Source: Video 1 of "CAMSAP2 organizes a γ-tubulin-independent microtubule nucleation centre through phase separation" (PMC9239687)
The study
The authors purify CAMSAP2 and tubulin and mix them in solution, without cells, to test what CAMSAP2 does in microtubule formation. CAMSAP2 has a long stretch predicted to be disordered, so they also examine the physical state of the protein on its own.

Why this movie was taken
It is part of the description of the material properties of CAMSAP2 condensates. Full-length mouse CAMSAP2 tagged with GFP (green) was used at 4 µM, a raised concentration chosen to make condensates easier to observe, in PEM-GTP buffer with 100 mM total salt; the protocol describes no added tubulin. The green round bodies are what the paper calls condensates. The mixture was loaded into a glass flow chamber and filming began right after loading. Single panel, fluorescence; the methods give a confocal microscope for phase separation imaging. The printed clock is minutes:seconds from the start of acquisition, 00:00 to 07:20. Frame interval and scale are not given.

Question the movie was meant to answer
How do the condensates behave over time, alone and near one another, and is this more like a liquid or a solid?

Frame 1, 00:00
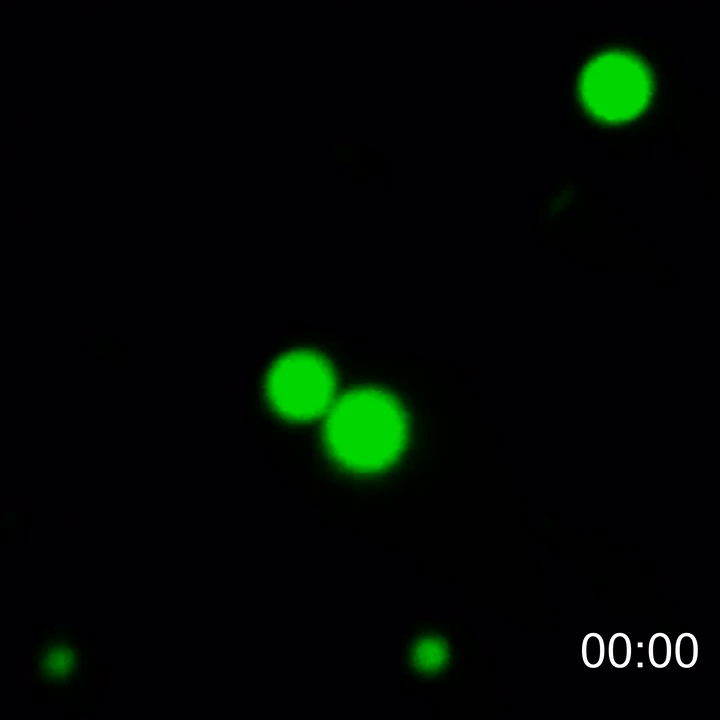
CAMSAP2 has separated from the buffer into dense, GFP-rich condensates, with little signal between them, so much of the protein has probably collected in these bodies. In cells, CAMSAP2 binds and stabilises microtubule minus ends, many of them away from the centrosome, through its C-terminal CKK domain. Here there are no cells and no added tubulin, so assembly must come from CAMSAP2 itself, probably through many weak contacts involving its long disordered region and coiled coils, favoured by 4 µM protein and modest salt.

The three large condensates are already nearly circular, as expected if surface tension minimises their area. Roundness alone does not prove they are liquid now, because a droplet can form as a fluid and then harden. Two smaller, dimmer ones may hold less protein in the optical section or lie out of focus. The signal inside the large bodies looks clipped, so its evenness says little about internal structure.

The informative pair is the two large neighbours, which meet or nearly meet while each keeps its own outline, with a sharp notch between them. If they touch and are liquid, a neck should widen and the pair should relax into one sphere, at a speed set by surface tension against viscosity; solid-like bodies would stay stuck as a doublet.

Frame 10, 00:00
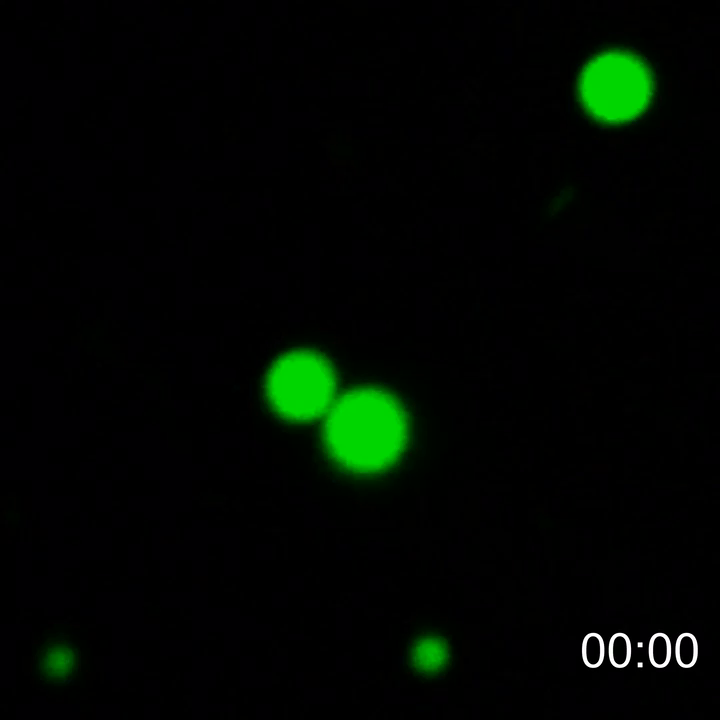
The CAMSAP2 condensates have not visibly changed: the two large neighbours keep separate rounded outlines with the notch between them, and the isolated large body and the two dimmer ones hold their size and place. The clock still reads 00:00, so less than a second has passed, or the same acquired image is simply being repeated. The lack of fusion therefore says nothing yet about liquid or solid behaviour. Even a fluid pair would look like this if its surfaces had not truly joined, or if the protein-rich phase were viscous enough to relax over seconds to minutes. The test of material state begins only when the clock advances.

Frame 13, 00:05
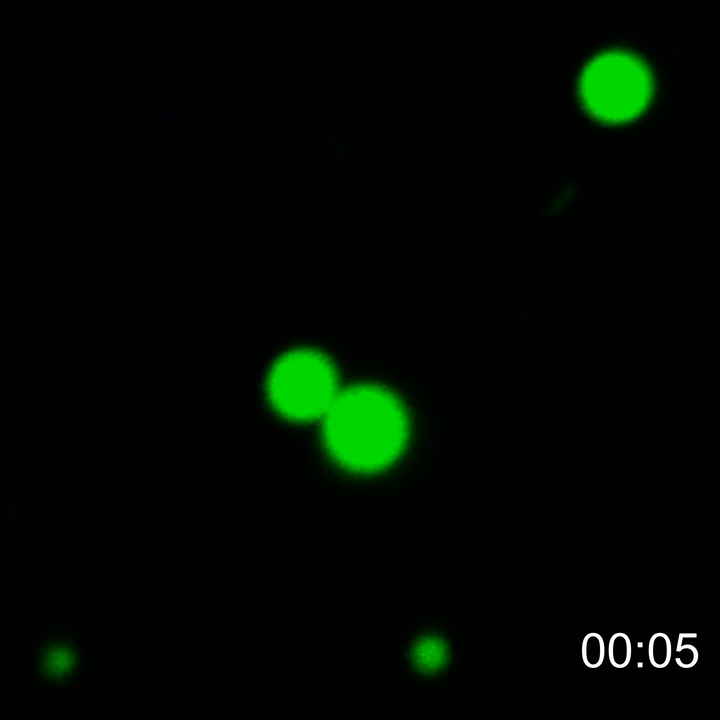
The two neighbouring CAMSAP2 condensates appear to have come into closer contact, and this may be the start of a neck between them. Within five seconds, the dim seam that separated them has filled with GFP signal as their centres drew slightly closer, while the isolated condensate stayed in place, so stage drift is not the cause. Brownian motion or settling could press the two together and squeeze out the buffer film. If their surfaces have joined, CAMSAP2 molecules can form new contacts across the junction and surface tension will begin to pull it wider.

The evidence is still thin. Both bodies remain nearly round with clear notches on either side, and the larger looks marginally wider, so a small change in height could merely overlap their blurred edges. Sticky solid particles could also touch this way. Only a widening neck and loss of the notches would show flow.

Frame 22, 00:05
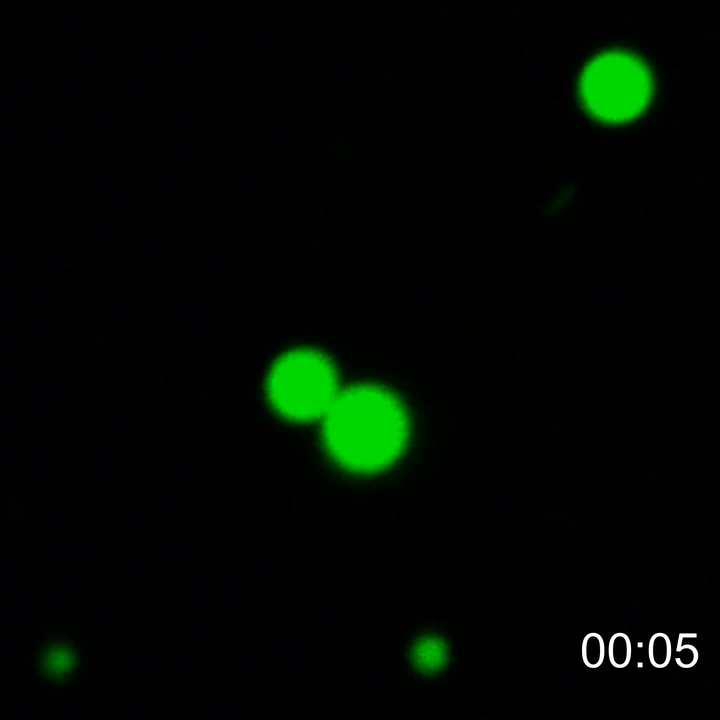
The CAMSAP2 condensates have not visibly changed: the two neighbours still touch through a narrow bridge of GFP signal with a notch on either side, and neither the bridge nor the notches have altered. The clock still reads 00:05, so this is probably the same acquired image held on screen, and the stillness cannot be read as a stalled or solid-like junction. Whether CAMSAP2 is flowing across the contact, or the two bodies merely press together, remains open until the next time point.

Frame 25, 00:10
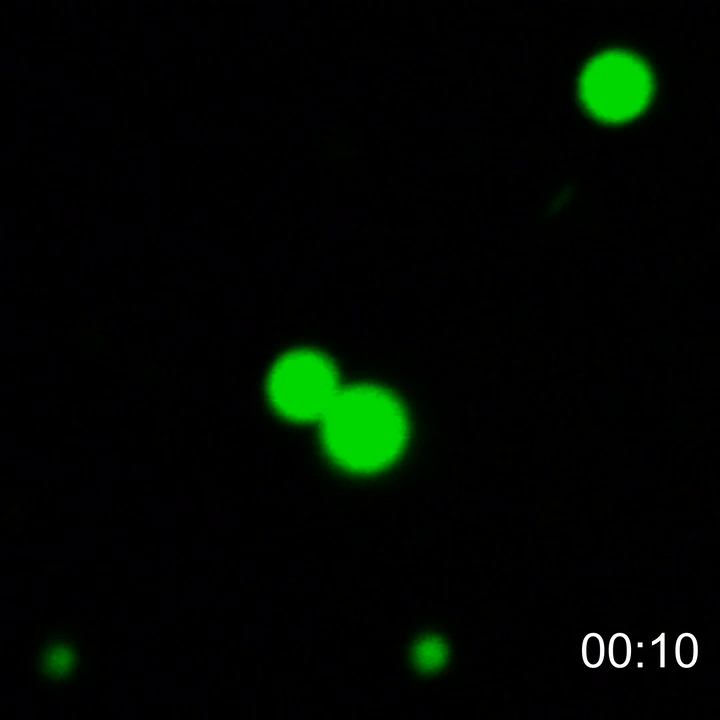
The two CAMSAP2 condensates have now probably joined and begun to coalesce, because the bridge between them has widened into a continuous neck of GFP signal over these five seconds. The notches on either side are shallower and the larger body has moved slightly toward its partner, while the isolated condensate keeps its place and size, so neither drift nor a general focus change explains it. This weakens the earlier idea of two hard particles merely touching, whose contact should have stopped growing.

A neck is sharply curved, so surface tension should pull hardest there and draw CAMSAP2 in from both sides. Most of each body is still round, as expected early on, when flow is confined to the junction. The slow widening suggests a viscous protein-rich phase, though without a scale its viscosity cannot be judged. Overlapping blur in the clipped signal could exaggerate the neck, and a soft gel could also begin this way before stalling.

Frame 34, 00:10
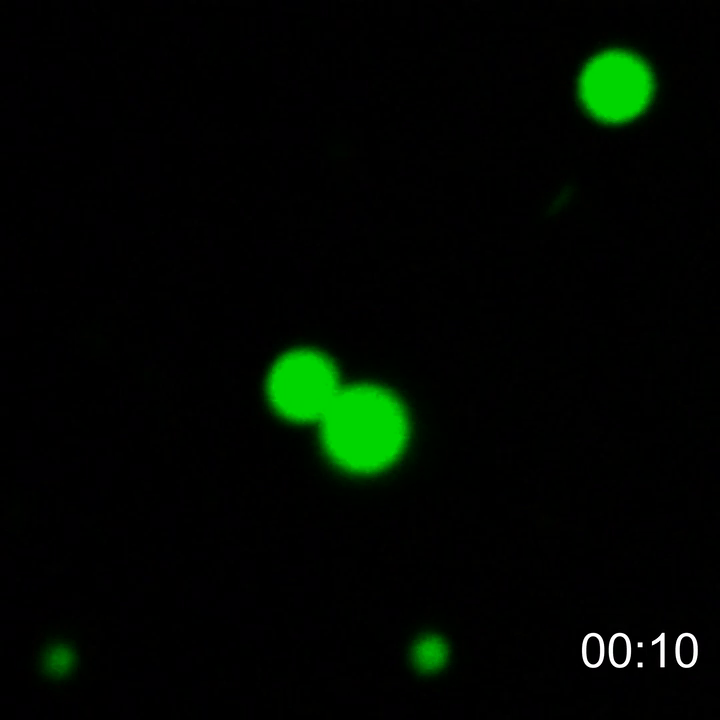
The joined CAMSAP2 condensates have not visibly changed: the neck keeps its width, a notch remains on either side, and the isolated body and the two dimmer ones hold their size and place. The clock still reads 00:10, so this is probably the same acquired image held on screen, and the unchanged neck is not evidence that coalescence has stalled or that the protein has gelled.

The earlier reading, that CAMSAP2 is probably flowing into the junction, is neither strengthened nor weakened. It rests on only three distinct time points, so the next one matters: a viscous liquid should keep filling the notches and draw the two centres together, whereas an elastic network would stop at a partly merged doublet.

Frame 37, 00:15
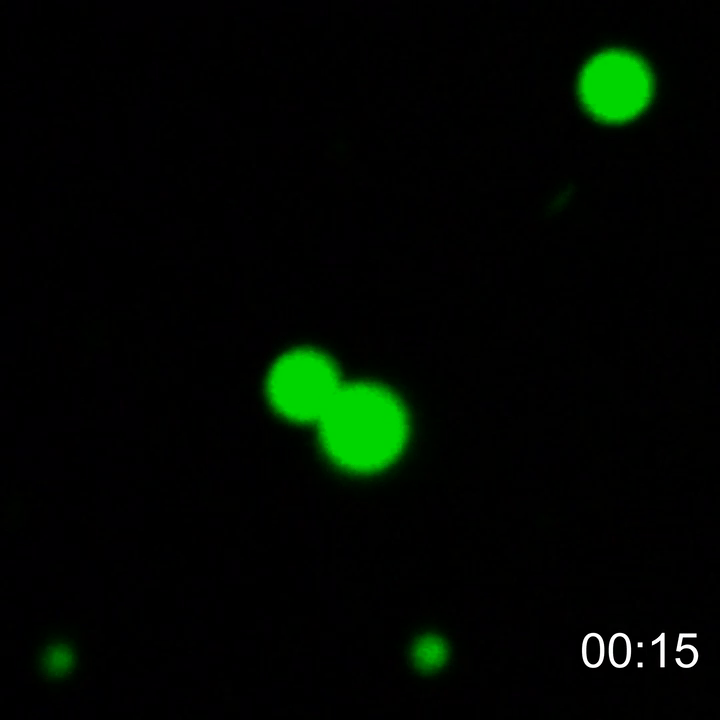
The joined CAMSAP2 condensates are still coalescing, slowly: at this new time point the neck is slightly wider, both notches are a little shallower, and the larger body has edged closer to its partner. The neck has grown at each of the last two advances of the clock, so the contact has not locked, which favours a viscous protein-rich phase over hard particles stuck together. For flow to continue, CAMSAP2 molecules must keep breaking and remaking their weak contacts, letting surface tension draw protein into the junction.

The step is small, and the larger body also looks marginally wider again while the isolated condensate is unchanged. It may be settling or shifting in height, so part of the apparent neck growth could be deeper overlap in the optical section. Both bodies remain mostly round, and a soft gel that will later stall is not excluded.

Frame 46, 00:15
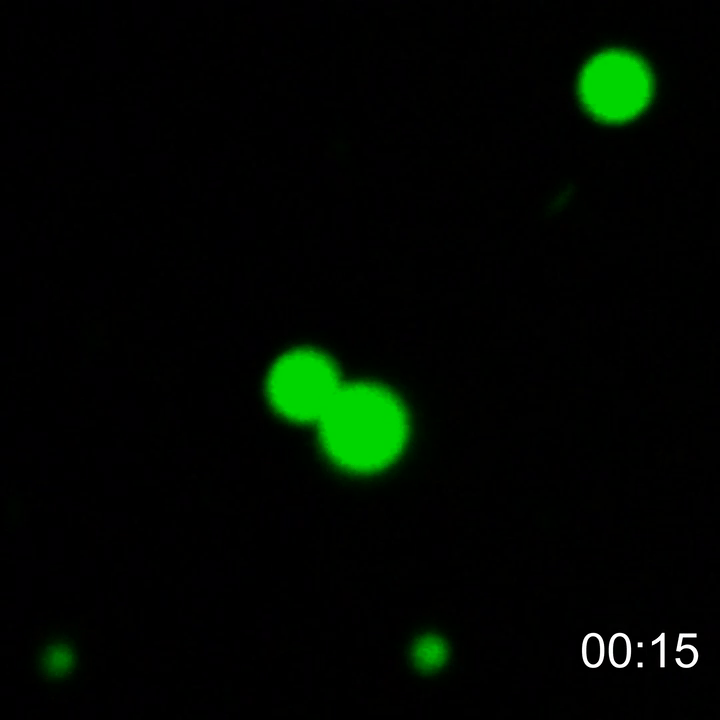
The joined CAMSAP2 condensates have not visibly changed: the neck keeps its width, a notch remains on either side, and the isolated body and the two dimmer ones hold their size and place. The clock still reads 00:15, so this is probably the same acquired image held on screen, and the pause cannot be taken as a sign that the protein network has set.

The reading of slow, viscous coalescence therefore still rests on the small steps between the four distinct time points so far. Whether CAMSAP2 contacts keep exchanging fast enough for the pair to round up, or hold it as a partly merged doublet, depends on what the neck does over the coming minutes.

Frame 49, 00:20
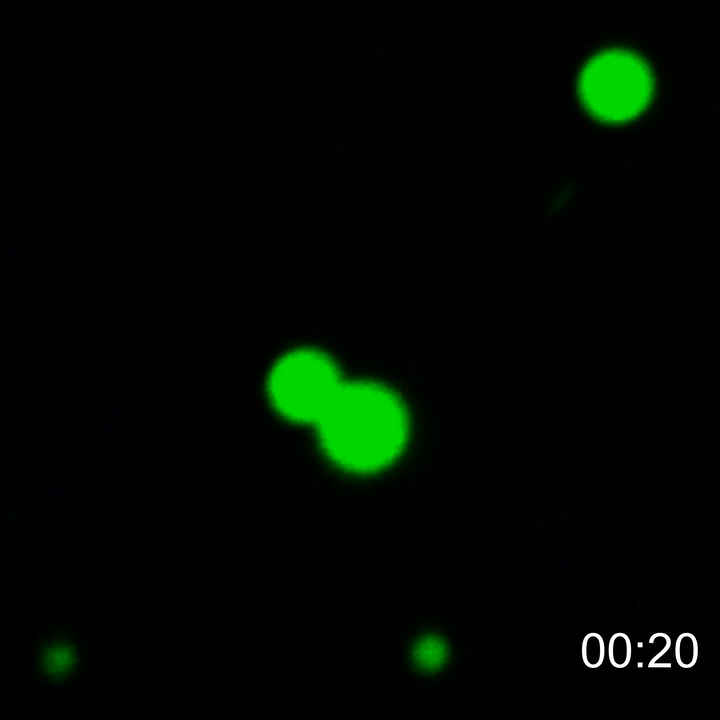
The two CAMSAP2 condensates are still coalescing steadily: the neck has widened again, by a step like those just before it and smaller than the first one from 00:00 to 00:05, and the sharp notches on either side have become shallower, rounded curves. That shape matters, because two bodies merely overlapping in the optical section should keep sharp corners where their outlines cross. Here the neck is now wider than two overlapping circles of these sizes would make it, so the corners are filling, as expected if surface tension draws CAMSAP2 into the most curved part of the surface.

The two centres have also drawn about 2% closer in these five seconds, while the isolated condensate is almost unchanged. The larger body is still widening slightly, so some settling into the optical section may add to the apparent growth. Because the neck has widened and the centres have approached at every advance of the clock, the surfaces probably joined early, by about 00:05 to 00:10. The far sides remain round, so flow is still local to the neck. A soft gel that later stalls is not yet excluded.

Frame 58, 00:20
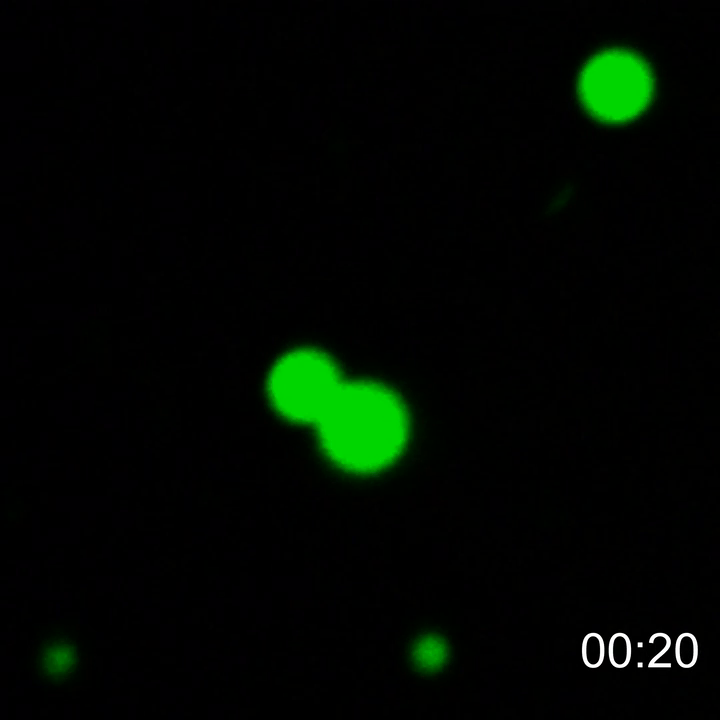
The merging CAMSAP2 condensates have not visibly changed: the neck keeps the width it reached at this clock reading, the rounded curves beside it are no shallower, and the isolated body and the two dimmer ones hold their size and place. The clock still reads 00:20, so this is probably the same acquired image held on screen, and the pause does not mean that the protein has gelled or that coalescence has stalled.

The case for flow therefore still rests on the neck having widened, and the two centres having drawn closer, at each of the four advances of the clock so far. If CAMSAP2 contacts keep exchanging, the next time points should show the smaller body being drawn into the larger and the far sides beginning to lose their separate curvature; an elastic network would instead leave the present waist in place.

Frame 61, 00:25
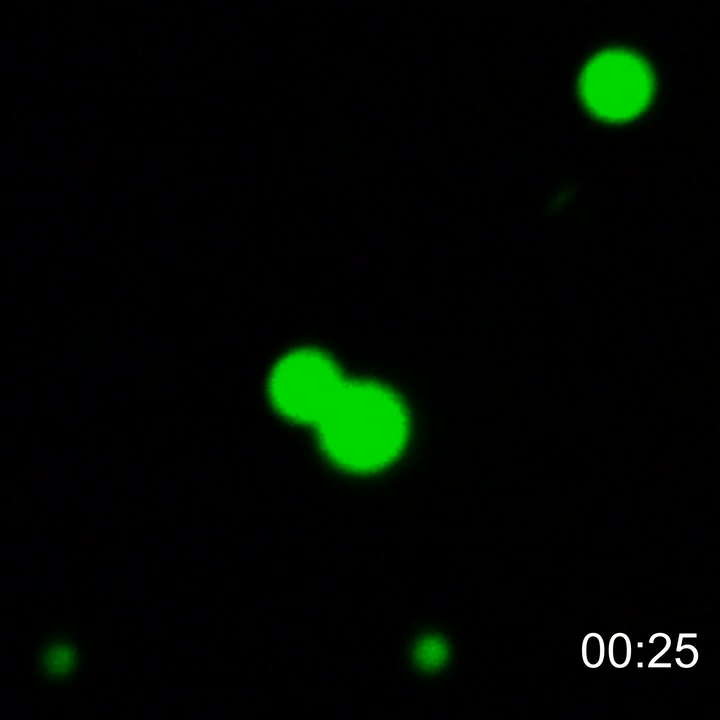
The CAMSAP2 pair is still coalescing: in these five seconds the neck has widened by about another 7%, a step equal to or somewhat smaller than the last, and the curves beside it are slightly fuller, while each body keeps its rounded far side. The two centres have also come 1–2% closer together. All the condensates share a small drift, but that cannot change the distance between two of them, so the pair is probably being drawn together by the shrinking surface around the neck.

The neck has widened less per step than at first contact, which is expected of a viscous liquid: as the neck fills, its curvature falls, so surface tension pulls less strongly while more protein must move to widen it. CAMSAP2 contacts that exchange slowly would give the same result, and so would a network beginning to resist elastically, although nothing has stalled. The earlier expectation that the far sides would soon lose their separate curvature is not yet met; rounding up, if it comes, will take much longer than seconds.

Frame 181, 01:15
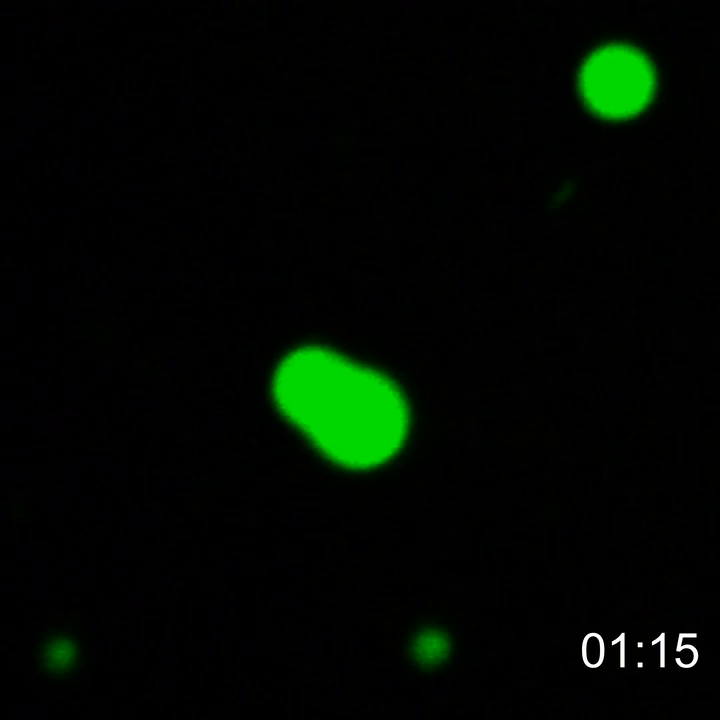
The CAMSAP2 pair is now flowing together into one body: over these 50 seconds the neck has widened steadily until it is slightly broader than the smaller condensate was, leaving only very shallow concavities where the notches were. The smaller end has also been drawn toward the larger, shortening the pair by about 5%. The isolated condensate stayed round but became about 2% wider, and the two small bodies dimmed, so a slow focus change or spreading on the glass may add a little to every outline. It could neither fill the notches nor shorten the pair.

Surface tension is probably pulling CAMSAP2 into the curved waist while its weak contacts break and re-form. The possible elastic resistance raised at 00:25 now looks unlikely, because the neck kept growing without stalling. Relaxation over a minute or more suggests a viscous liquid, although drag from the glass could slow it too. The body is still pear-shaped, so a late arrest before full rounding remains possible.

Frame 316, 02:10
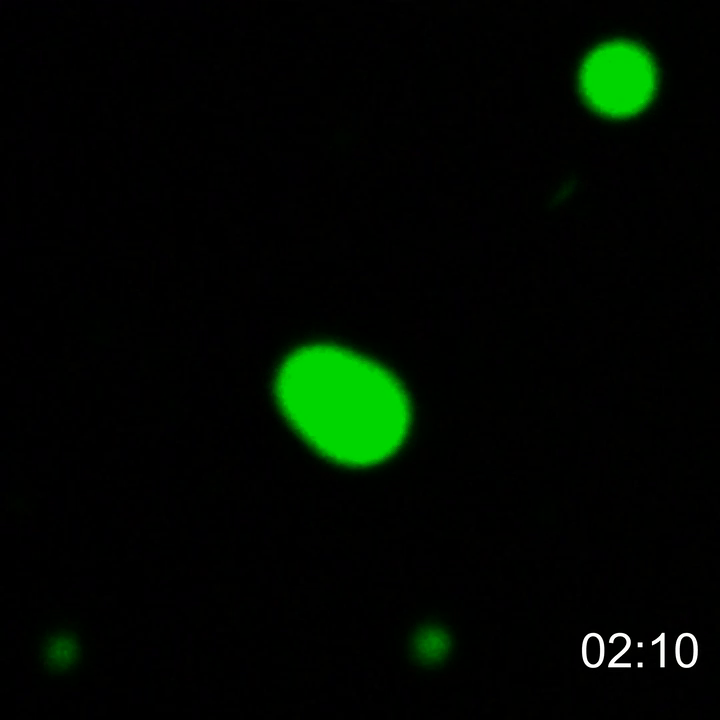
The CAMSAP2 pair has lost its waist and become a single egg-shaped droplet. Over these 55 seconds the remaining concavities filled gradually until the flanks were straight or just bulging outward, while the long axis shortened and the narrower end grew broader and blunter. The isolated condensate stayed round but became about 2% wider again, so spreading, slow growth or a focus change probably adds to the outlines. The shortening of the long axis runs against that general widening, so CAMSAP2 is probably being rearranged within the merged body, whether or not some is also added from solution.

This argues strongly against the partly merged doublet expected of an arrested gel: CAMSAP2 contacts still exchange fast enough for the whole body to deform, not only the neck. With no concave surface left, the drive is probably the pressure difference between the more curved ends and the flatter flanks. That difference shrinks as the droplet rounds, so the remaining relaxation should slow. Taking minutes points to a viscous liquid, or one slowed by contact with the glass, and full rounding is not yet reached.

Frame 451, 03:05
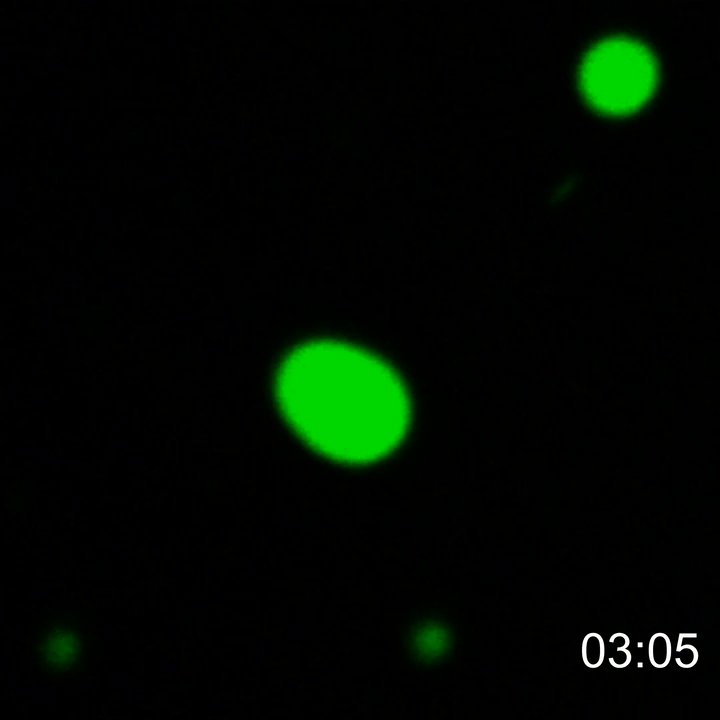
The merged CAMSAP2 droplet is still rounding up, but more slowly, changing over these 55 seconds from an egg shape to a blunter oval. Its nearly straight flanks have bulged outward and the narrower end has broadened, while the long axis has shortened only a little. Protein is therefore probably still flowing from the curved ends toward the flatter sides. The gradual slowing, without a sudden stop, fits the earlier expectation that the pressure difference driving this flow weakens as the droplet nears a circle.

The isolated condensate stays round but looks marginally wider, and the dimmer bodies are slightly fainter, so a small focus change may add to the apparent broadening. It would not by itself selectively fill the flanks. The origin of the droplet in two bodies is now almost erased, as expected of a viscous liquid whose CAMSAP2 contacts keep rearranging. The remaining elongation could still reflect slow relaxation, adhesion to the glass or gradual hardening.

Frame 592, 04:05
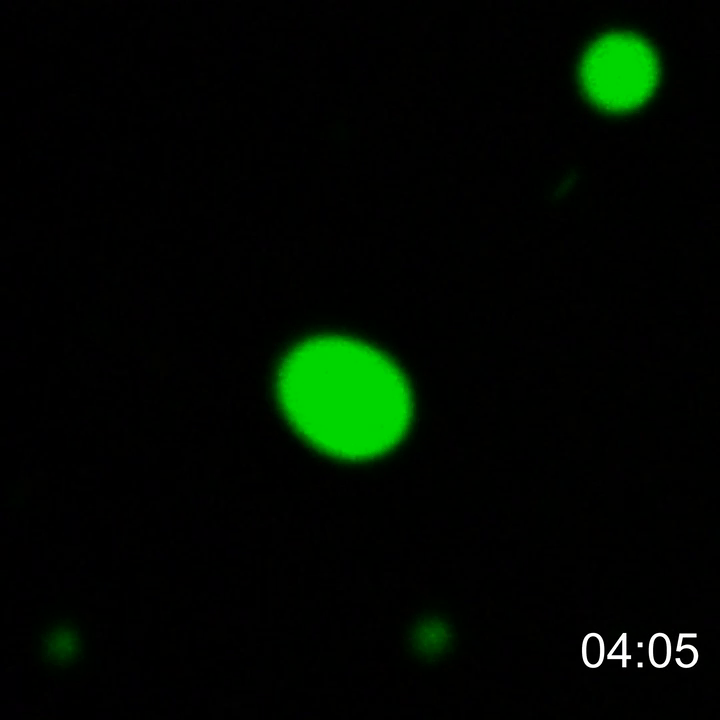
The merged CAMSAP2 droplet is still rounding up, but only slightly: over this minute its flanks have filled out a little, turning the blunter oval into a fuller one, with its length falling from about 1.29 to 1.23 times its width. This change is clearly smaller than in the previous, similar interval. The isolated condensate kept its roundness and mean size, although its edge softened, which points to slow focus drift or dimming. The droplet became rounder at the inner and the outer part of its edge alike, so that softening does not explain the change.

CAMSAP2 is probably still creeping from the ends toward the sides, driven by a pressure difference that shrinks as the curvature evens out. A viscous liquid should approach a circle in this way, with ever smaller steps. However, contacts that strengthen with age, or an edge pinned to the glass, would also slow the last stage. The droplet remains visibly elongated after four minutes, so liquid-like flow is well supported, but complete relaxation is not yet shown.

